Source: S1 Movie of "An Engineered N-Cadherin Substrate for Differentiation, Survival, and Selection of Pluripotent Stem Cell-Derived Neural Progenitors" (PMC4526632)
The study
The authors make neural progenitor cells from mouse embryonic stem cells (line ST1) or mouse induced pluripotent stem cells (carrying Nanog-GFP), grown as floating clusters (neurospheres) in serum-free medium for 5 days. They plate the clusters, or cells dissociated from them, on dishes coated with N-cad-Fc (the outer part of N-cadherin fused to Fc), gelatin or poly-L-lysine, and test how the coating affects neurites, survival, cell identity and signalling.

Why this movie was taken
To follow neurospheres live on the N-cad-Fc coating, alongside the still-image neurite assay. Single-panel phase contrast, with no fluorescent marker. The methods say imaging began 24 h after plating, one frame per 10 min, 135 frames, 1 pixel set as 1 µm; this file has 128 frames (about 21 h at that interval). No clock or scale bar is visible in the first and last frames. Not stated: which stem cell type is shown, and whether the inhibitors CKI-7 and SB431542 were used during sphere formation.

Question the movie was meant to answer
How do neurites and cells at and around a neurosphere behave over time on this substrate?

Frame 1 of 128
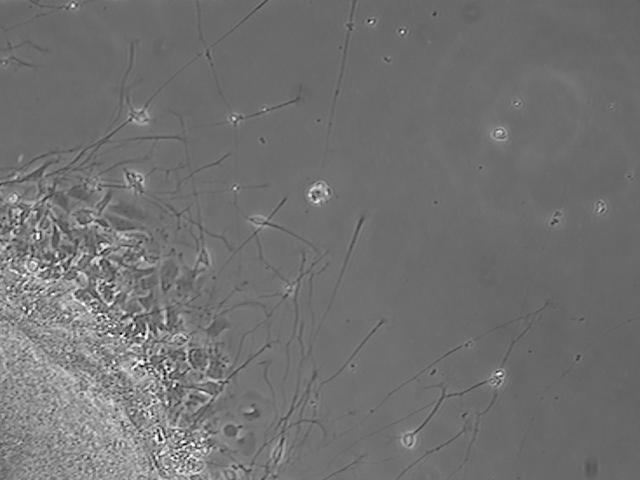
The neurosphere is a dense cluster of stem-cell-derived neural progenitors and their young neuronal offspring, and about a day after plating it is already spreading and sending out neurites. In the body normal N-cadherin joins neighbouring neural cells. Here the dish carries its outer domain, so a cell's own N-cadherin can bind the coating as if it were another cell. From other work, calcium-dependent binding of this kind links through catenins to actin; a growth cone uses that grip to turn actin flow into forward pull, while microtubules fill the shaft behind it. The movie tests how cells and neurites use this surface over time.

At the sphere's edge, cells have flattened into a crowded apron, probably progenitors, though no marker confirms identity. Beyond it, long thin neurites run outward, some bundled and some single. Small phase-bright cell bodies with two or more slender processes lie well away from the apron, as expected of young neurons that migrated out, although some may have landed there at plating. Several processes cross or meet, but contact here does not show synapses. A few rounded bodies without processes are probably unattached or dying cells. One frame cannot tell which neurites are growing, retracting or guiding cells.

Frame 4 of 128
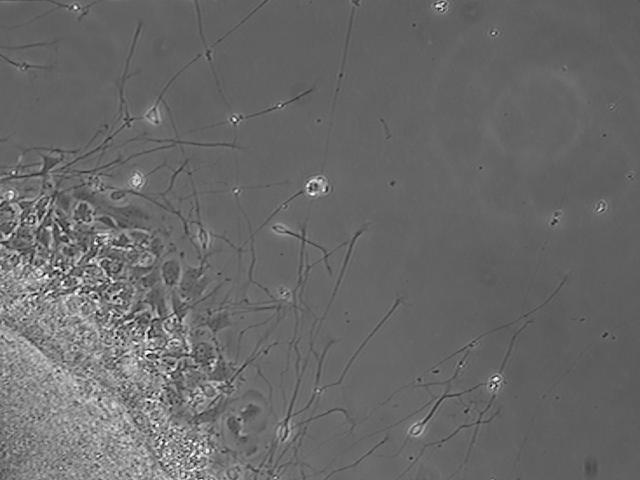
The young neurons are extending neurites and moving their cell bodies outward within about 30 minutes, so the network is actively growing. The fastest tip, on a process near the sphere's upper border, gains several cell-body lengths, and two outer neurites lengthen more modestly. Another long neurite near the sphere gains nothing, so growth cones on the same coating act independently, probably as each one's grip and microtubule advance vary.

Several cell bodies slide along their own leading processes, away from the sphere. This fits neuronal migration in which motors and actomyosin bring the nucleus up behind an anchored process, though neither is labelled here. One neurite passes a migrating neuron and reaches a large rounded body. That body has stayed put while others drifted off, so my earlier "unattached" does not fit it. A cell above the apron has rounded up, perhaps to divide or detach. Apron cells keep changing shape, but their front barely advances: neurites and neurons are outpacing it.

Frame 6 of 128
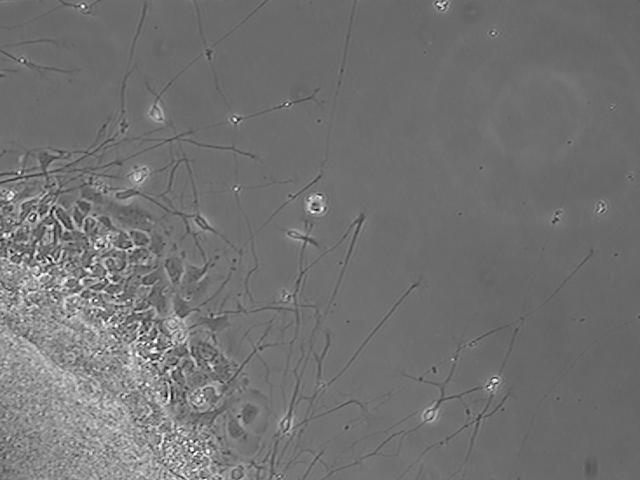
The young neurons are still advancing, and some neurites are now meeting one another. Two outer growth cones gain about 25 and 35 µm in 20 minutes if the stated scale applies, a brisk rate that suggests good grip with microtubules filling in behind. The neurite that had reached the large rounded body now ends beside a long process coming from farther out, possibly touching it. The body shifts aside by most of its own width, so it is only loosely held and my earlier inference from its staying put was too strong. Another neurite converges on a nearly stalled tip; shared N-cadherin could favour such adhesion, but bundling is not proven.

Migration is adjustable too. One neuron slides forward while its long leading process shortens sharply in the last 10 minutes, probably losing distal grip or being pulled in by actomyosin. Another closes on the fork of its leading process. The rounded cell above the apron has not divided, and the apron front hardly moves.

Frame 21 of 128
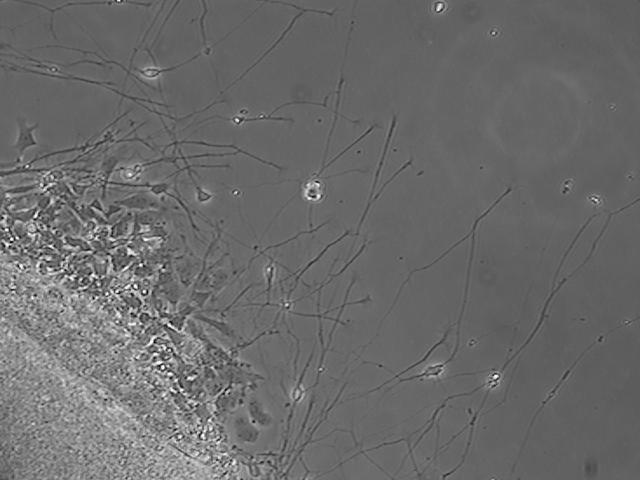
The young neurons keep widening their network over these roughly 2.5 hours, but neurite growth and cell-body movement have come apart. One outer growth cone gains about 130 µm, or 0.9 µm/min if the stated scale applies, fairly steadily, so adhesion and microtubule advance have been sustained. The neuron below it shifts outward, becomes spindle-shaped and sends a new process to meet that neurite, with contact but no proof of lasting bundling. Its bright neighbour lengthens its neurites greatly while its body hardly moves, so extension does not require the soma to follow.

Direction is reversible too: a spindle-shaped neuron near the large rounded body slides some 50 µm back toward the sphere, probably as traction shifts to another process. The nearly stalled tip I described has resumed growth, and two neurites now end separately there, so that pause was temporary.

Apron cells continually change shape and neighbours, yet advance far less than neurites. The rounded cell above them still shows no division.

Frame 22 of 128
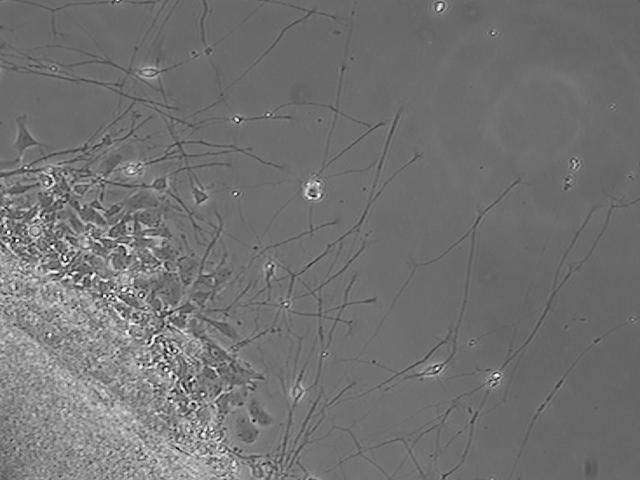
The young neurons are spending these 10 minutes mainly on neurite growth, while most of their phase-bright cell bodies stay put. Several outer growth cones gain roughly 10 to 15 µm if the stated scale applies, matching the steady pace seen earlier, yet a few tips just above the sphere do not advance. That again suggests control within each growth cone rather than one response to the shared coating.

One neurite outside the apron has advanced to the lower shaft of a longer one, so the two now look continuous. N-cadherin on both could favour growth along a neighbour, but this may simply be contact or crossing. At the apron's edge, a thick process lengthens by about 15 to 20 µm and becomes more distinct, so outgrowth from the sphere continues.

Far out, a small phase-bright body without processes jumps about 40 µm as growth cones arrive beneath it, so it is loosely held and probably not a migrating neuron. Cell shape changes as quickly: the star-shaped cell above the apron draws in some side points. The apron front still barely advances.

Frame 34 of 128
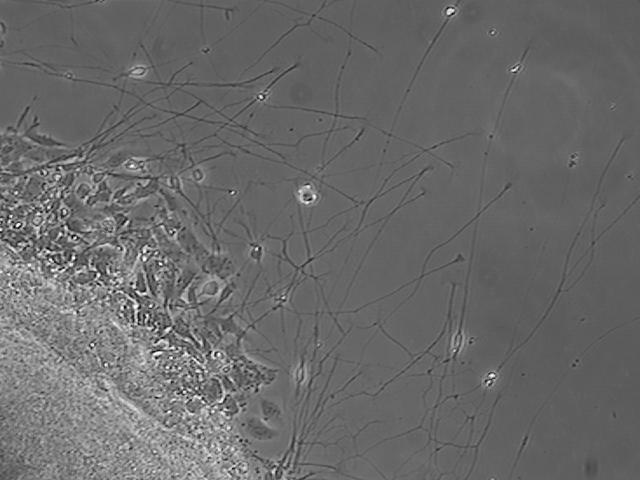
The young neurons are still expanding their network over these two hours, but their contacts prove temporary and direction is set cell by cell. The oblique and upright neurites that appeared joined separate: the upright one continues straight outward, while the oblique one withdraws by tens of micrometres, then regrows almost to its former position. That favours crossing over stable bundling, and a brief loss of growth-cone grip could explain the reversal.

The neuron behind the upright neurite turns into line with it and slides about 35 µm outward, so here the soma does follow its leading process; its neighbour stays put. The loose phase-bright body, still without processes, hops toward the upright neurite in two steps of roughly 45 µm, lands at its tip and then travels outward with it. The growth cone has apparently caught it, so it is a carried cell or fragment rather than a swelling of the growth cone.

Another growth cone advances steadily at roughly 1 µm/min, if the stated scale applies, and meets a round body, which then shifts. Apron cells now advance visibly near the star-shaped cell, which elongates, and one broad cell spreads at the margin, so the apron is slow rather than static.

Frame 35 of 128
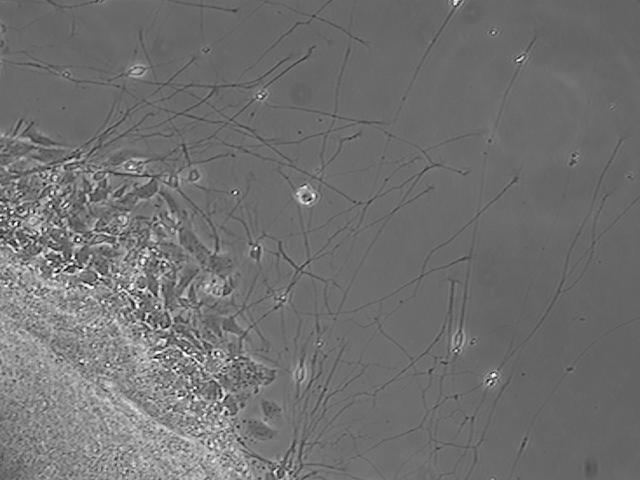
The young neurons keep extending their network over these 10 minutes, but each growth cone sets its own pace. Above the sphere, several neurites gain about 20 to 25 µm if the stated scale applies, while others farther out gain only about 10 µm. The short upright neurite beside the spindle-shaped neuron barely advances, and a branch near the upper edge withdraws by nearly 15 µm, probably through local loss of grip.

The phase-bright body near the far upright tip shifts outward by about the same distance as the tip, roughly 10 µm. That joint travel fits a body stuck to the neurite and carried by it, since it had no processes before the neurite reached it. The spindle-shaped neuron below it stays put.

In the apron, a rounded, pale-rimmed cell rapidly becomes a granular, scalloped form, perhaps through contraction or blebbing. Division, death and overlap with neighbours remain possible. The surrounding cells rearrange, but the apron front hardly advances.

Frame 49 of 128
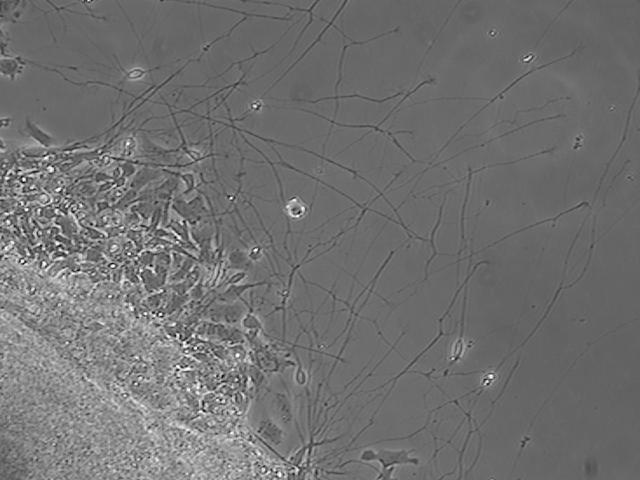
The young neurons keep lengthening neurites over these 2.3 hours while most of their cell bodies hold position. One oblique neurite gains roughly 135 µm at about 1 µm/min, if the stated scale applies, and the far upright neurite grows out of the field, so the coating still supports sustained traction. The short upright neurite beside the spindle-shaped neuron, which had nearly stalled, now grows about 110 µm alongside the longer one.

The phase-bright body shuttles back and forth by tens of micrometres on the far upright neurite, then lies beside another neurite that has grown in under it. No process of its own is clear, so it still looks carried or loosely stuck.

Flat cells now join the spread: a spindle-shaped one pulls largely clear of the upper apron, and a broad, lobed one crawls in from beyond the field. These may be progenitors or glia-like cells. The apron front reaches modestly farther out. Within 10 minutes, compact dark cells lie side by side in place of the granular apron cell, so it probably divided, although crowding hides the split.

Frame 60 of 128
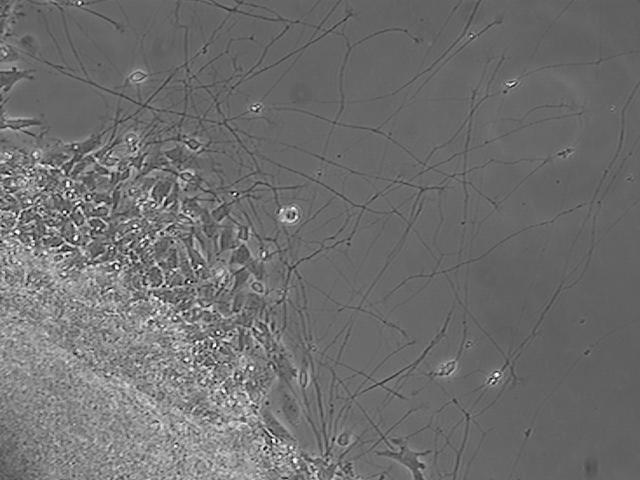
The young neurons are still widening the network over these 110 minutes, with growth and retraction occurring side by side. The shorter upright neurite gains roughly 115 µm, if the stated scale applies, while the phase-bright body near its tip slides about 30 µm back toward the sphere along another neurite. A second, smaller body that had sat still on the dish for hours is reached by a growth cone, shifts, and is then seen on the shaft moving rearward while the tip grows on. Neurites therefore pick up and carry loose material.

One neurite crossing the upright shaft withdraws by some 60 µm and leaves a straighter, thicker strand, probably because its growth cone lost grip and tension drew the shaft in. By contrast, another keeps its tip against a distant long shaft; N-cadherin adhesion between neurites could hold it, but this is unproven. The spindle-shaped neuron swings out of line with the upright neurite and shifts back toward the sphere.

Flattened cells push the apron modestly outward, and the dense granular zone behind them widens, probably as the sphere flattens. The broad, lobed cell becomes more ragged, suggesting active edge remodelling.

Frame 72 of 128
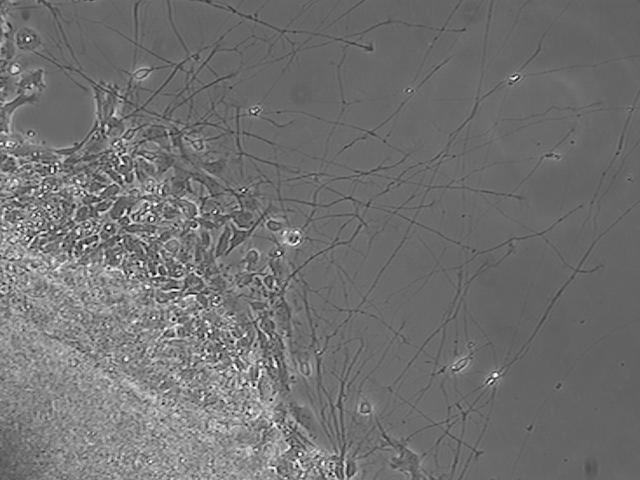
The apron has become the most active part of the system over these two hours, with its cells now crawling out through territory that neurites opened first. Along the neurite bundle at its upper edge, elongated cells climb into a column, most visibly in the second hour. Together with flat cells from the field's border they frame a smoothly curved bare patch, whose concave edge suggests actomyosin tension between adhesions. The neurites may act as a track, but the coating alone could support this.

One flat border cell divides: it draws in, is a bright sphere for two frames, then splits into two touching lobes that flatten side by side. At least some flat cells are therefore still cycling, which fits progenitors or glia-like cells but not postmitotic neurons.

The small body caught by a neurite keeps moving rearward along it at about 0.8 µm/min, if the stated scale applies, while the tip extends, then pauses; the larger phase-bright body barely moves. One neurite gains roughly 75 µm outward. Another loses its hold on the distant long shaft, pulls back some 50 to 60 µm and regrows to it, so that contact was reversible. Apron cells also reach the large rounded body, which has shifted about 25 µm. The spindle-shaped neuron turns and the bright neighbour stays put.

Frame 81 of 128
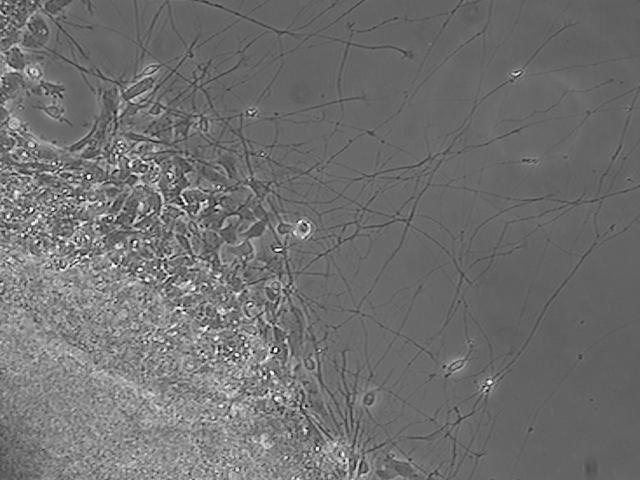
The bare patch beside the apron is now being entered by individual cells while its smooth rim on the apron side persists. Over these 90 minutes the two daughters of the dividing border cell part from each other, put out pointed protrusions, and come to lie within the patch as separate branched cells. So cells enter here by division as well as crawling, and the far edge loses its smooth contour around them. On the opposite side, an elongated cell climbs the neurite column almost to a phase-bright neuron, which hardly moves.

The apron also displaces what it meets: the large rounded body shifts about 15 µm outward alongside the flat cell touching it, suggesting a push.

The small phase-bright body that a neurite had caught travels about 160 µm more to the apron margin, at up to roughly 4 µm/min before slowing, if the stated scale applies. It is much smaller than a soma, so passive carriage along neurites explains it better than migration; the motor is not shown.

One outer growth cone gains about 40 µm and then stalls. Several distant neurites realign into straighter shared paths, consistent with tension and mutual adhesion.

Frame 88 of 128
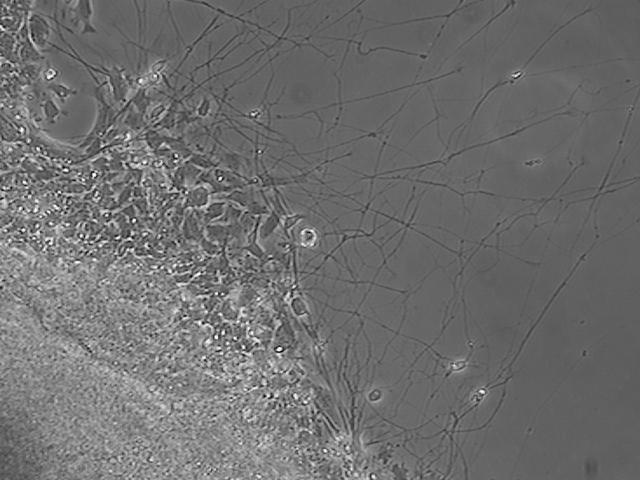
The young neurons keep extending the network over these 70 minutes, while flattened cells remodel more than they advance. Beyond the cell column, one neurite gains roughly 105 µm at about 1.5 µm/min, if the stated scale applies, so its growth cone keeps a sustained grip. Nearby, a thicker neurite nets only about 15 µm: its shaft buckles once, straightens as the tip pushes out, then buckles sharply again in the last 10 minutes as the tip slips back more than 20 µm. The slack therefore probably comes from the growth cone losing hold while the shaft behind keeps its length.

The bright neuron that long held its place now slides a little over 10 µm, and one of its processes bows, consistent with a changed balance of pull among its neurites. Another outer neuron stays put while its leading process grows outward.

In the column, a flat cell rounds up for a few frames and respreads. This suits mitosis, but no daughters are clear here. The two sister cells in the bare patch repeatedly change shape without filling it, and the smooth rim persists. The large rounded body shifts another 10 µm or so, still beside a flat apron cell.

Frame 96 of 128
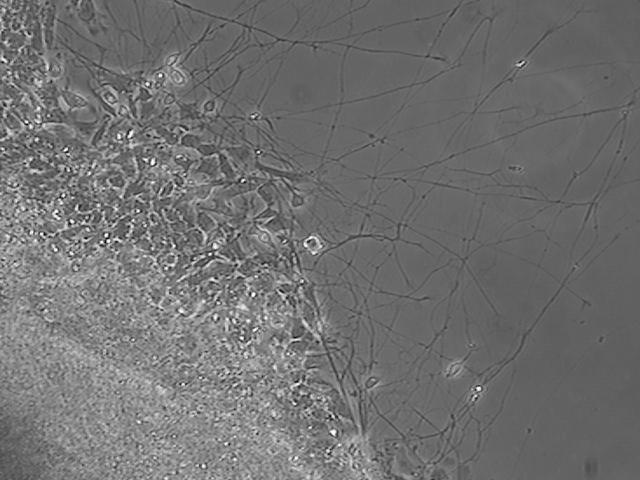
The flattened cells are now closing the bare patch beside the apron, which had stayed open while its sister cells changed shape. The gap shrinks over most of these 80 minutes, and late on a broad, pale-rimmed cell spreads inside it, leaving only a sliver. Crawling and spreading on the coating probably contribute; contraction of the once smooth rim could help, but actomyosin is not labelled. Behind them, spread cells become distinct where the sphere was granular, as if it is still thinning.

The neurite that buckled regrips and slips more than once, bending and straightening, before ending straighter with its tip about 20 µm farther out, if the stated scale applies. Near the sphere's lower edge, separate strands gather into fewer, thicker ones, as expected when adhesion zips shafts together (PMC5478281). Growth continues: one tip gains roughly 55 µm and meets a long upright neurite near the field's edge, another about 60 µm. Most distant neuron bodies barely move, and the loose phase-bright body on the far neurite shifts only about 12 µm outward. The large rounded body becomes angular beside a thickened neurite, perhaps being pulled by it.

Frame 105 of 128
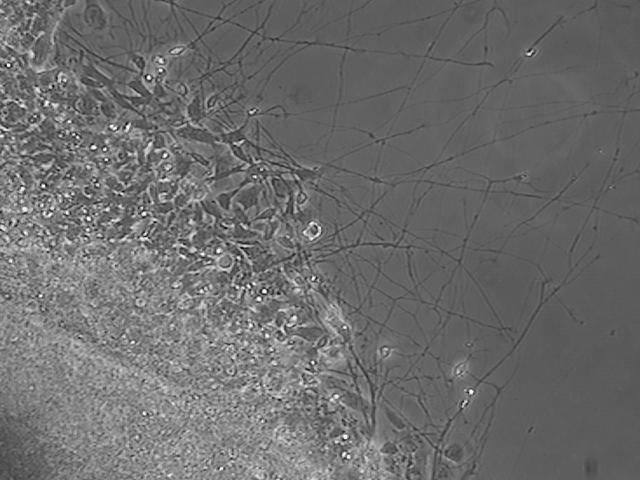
The sphere's lower margin is now spreading behind the neurites. Over these 90 minutes a broad, flat cell becomes distinct in the granular edge and stays, while smooth flat cells emerge farther along beyond the bundle. The bundle's base shifts outward by about 10–15 µm, if the stated scale applies, so the spreading cells probably push it, though neurite tension could also re-route it.

A small neuron just outside the bundle slides about 35 µm outward, fairly steadily, while other neuron bodies move much less, so soma advance remains an individual choice. The loose phase-bright body on the far neurite drifts about 15 µm, and the large rounded body shifts a little over 10 µm.

The neurite that met the far upright one has grown past it toward the field's edge, making that contact a crossing rather than a stop. Another tip gains about 45 µm, then slows where it meets a neighbour, while the thick oblique neurite's tip first reaches farther out, then withdraws by about 50 µm in the last 40 minutes. Growth and loss of grip still coexist.

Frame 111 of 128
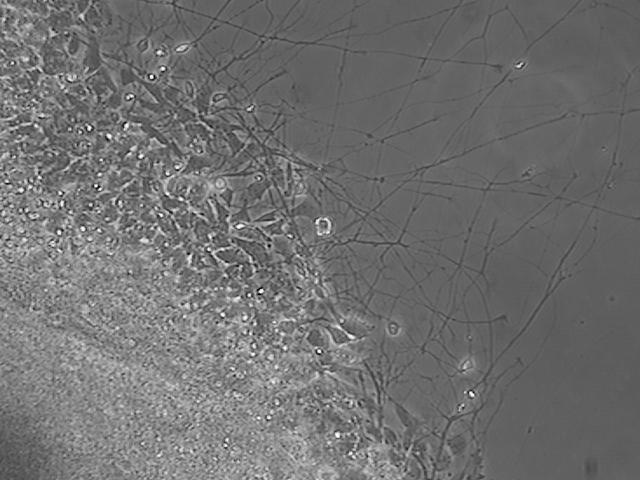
The flattened cells are now carrying much of the sphere's spread. Over this hour several broad cells become distinct at the lower margin, one fanning out past the neurite bundle, and elongated cells with clear outlines emerge where the apron was granular. The sphere is probably thinning as cells crawl out and trade cell-cell contacts for grip on the coating.

The small neuron outside the bundle advances another 20–25 µm or so, if the stated scale applies, slowing late. The loose phase-bright body on the far neurite holds still, then jumps roughly 15 µm back toward the sphere in the last 10 minutes, as a weakly attached body would when the neurite under it moves. The large rounded body likewise shifts about 12 µm in one early step, then stops, fitting intermittent push or pull.

Among neurites, the upright one and the thick oblique one now line up as a nearly continuous strand, consistent with tension and adhesion, while a side branch near their junction disappears, probably by retraction.

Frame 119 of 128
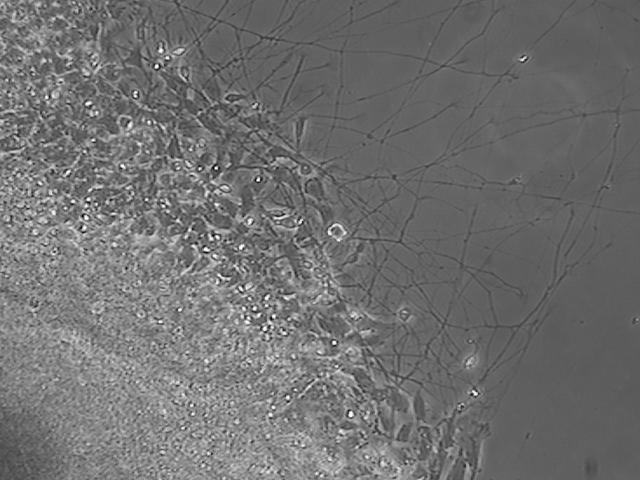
The apron and the neurite network are expanding together over these 80 minutes. At the upper apron edge, an elongated flat cell slides out past the neurite bundle, and elongated cells fill the lower margin, so outward crawling continues. Early on, two rounded cells sit together at the lower margin, and one shows a straight bar across its middle, as lined-up chromosomes would; flat, spread cells soon replace them. Mitosis is likely, but I cannot follow daughters. Late on, small phase-bright bodies cluster where the granular sphere meets the spread cells, perhaps dying fragments or loosely attached cells exposed by thinning.

The large rounded body and the small neuron outside the bundle both move fairly steadily outward, by about 12 and 18 µm if the stated scale applies. For the body this weakens my earlier idea of intermittent push or pull.

A neurite beyond that neuron gains about 25 µm and joins the thick oblique strand, which bends at the meeting point, consistent with adhesion under tension. Another gains about 40 µm, while a side branch near the loose phase-bright body disappears, probably by retraction.

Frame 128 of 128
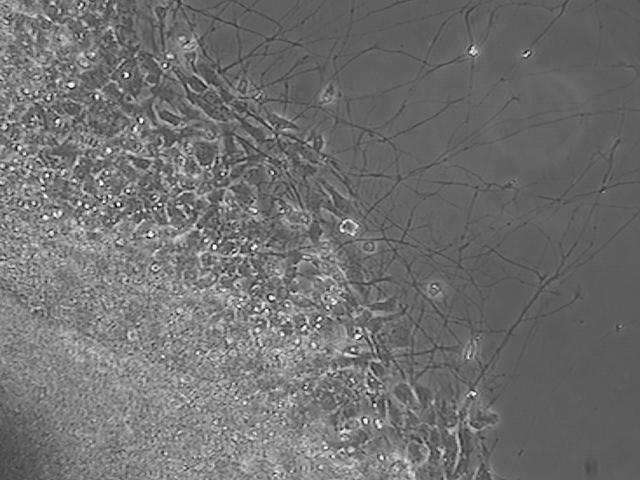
The system ends the movie still expanding, with cells now moving among the neurites. Over these 90 minutes one flattened apron cell draws in its spread edges, becomes spindle-shaped with a leading process, and pulls clear by about 40 µm, if the stated scale applies, mostly in the last half hour. It probably released its neighbours while keeping grip ahead, though whether it is a progenitor or neuron is unknown. The cells behind it elongate side by side along the margin, perhaps aligned by shared tension.

The small neuron outside the bundle travels outward another 40 µm fairly steadily. By contrast, a phase-bright cell body enters from beyond the field and slides toward the sphere at a little over 1 µm/min, with one process ahead and a thick one trailing, as a migrating neuron would. The loose phase-bright body on the far neurite barely moves. Direction thus remains a cell-by-cell choice.

One neurite reaches the thick oblique strand and meets it; another crosses it and grows on, while the strand's outer end extends to the field's edge. The upper far upright neurite appears to shorten, so growth and retraction persist together.

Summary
Neural progenitors and young neurons leave the neurosphere together but at different speeds. Neurites lead: growth cones probably grip the N-cadherin coating and turn actin flow into pull, while microtubules fill the shafts. From movie start, about 24 h after plating, neurites extended at about 1 µm/min over hours and 1.5–2 µm/min in bursts, if the stated scale applies. Some stalled, withdrew and regrew, and by 3.5 h neurites crossed or touched widely. Cell bodies acted separately: some slid outward, some returned toward the sphere, and others held still for hours. Neurites also caught and carried loose bodies.

Flat apron cells advanced more slowly but throughout the movie, at roughly 7–10 µm/h. At about 11 h one flat cell divided, so some of these cells still cycle. From about 10 h they crawled conspicuously into neurite-filled territory, nearly closed a bare patch by 16 h, and spread along the lower margin from about 17 h. By 21 h the apron front lay roughly 150–220 µm farther out, and spread cells occupied areas that had been granular, probably because the sphere was flattening. Neurite strands meanwhile straightened and gathered, consistent with tension and mutual adhesion. Growth and retraction continued to the end.

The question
The movie answers the question clearly for visible behaviour and partly for mechanism. On N-cad-Fc, neurites extend far and persistently but reversibly (frames 6–49), many contacts are only crossings (34, 105) or are lost and regained (60–72), and strands later align or bundle (81, 96, 111). Neuronal bodies move outward, inward or hardly at all (21, 34, 60, 128), so long neurites do not require soma migration. Apron cells spread more slowly, rearrange constantly, and sometimes divide (67–69; probably 34–36 and 112–113). The movie cannot show that N-cadherin causes this, because gelatin and poly-L-lysine are not shown and nothing is blocked. Nor can it establish cell identity, survival, signalling or synapses.

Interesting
1. Movement toward the sphere has two forms. Some neurons with processes slide inward (21, 60, 128), perhaps because their processes compete. Separately, growth cones catch loose, process-free bodies: one rides an advancing tip and then shuttles (28–128), and a smaller one moves rearward along a growing neurite and on to the apron (57–81). I am confident that neurites carry these bodies, not of the motor. Seeding N-cadherin-coated and plain beads while imaging actin and microtubules would test it; nuclear and centrosome labels would follow true migration.

2. A neurite buckles each time its tip slips back, then straightens as it regrips (83, 88–96), and strands gather into thicker ones (81–111). In olfactory axons, adhesion drives zippering while tension opposes it (PMC5478281), so the network could be remodelled by their balance without new growth. I am fairly sure of slip and regrip, less of the adhesion molecule. Cutting strands to measure recoil, and blocking N-cadherin or myosin II, would test it.

3. Flat cells climb along a neurite bundle and frame a smooth-edged bare patch; a border cell divides, its two daughters enter, and the patch nearly closes (67–96). Neurites may guide the cells, and contractile rims may delay or assist closure. Division and closure are clear; guidance is uncertain. Removing neurites by laser, imaging myosin and adhesions, and staining for nestin, GFAP and βIII-tubulin would test mechanism and identity.

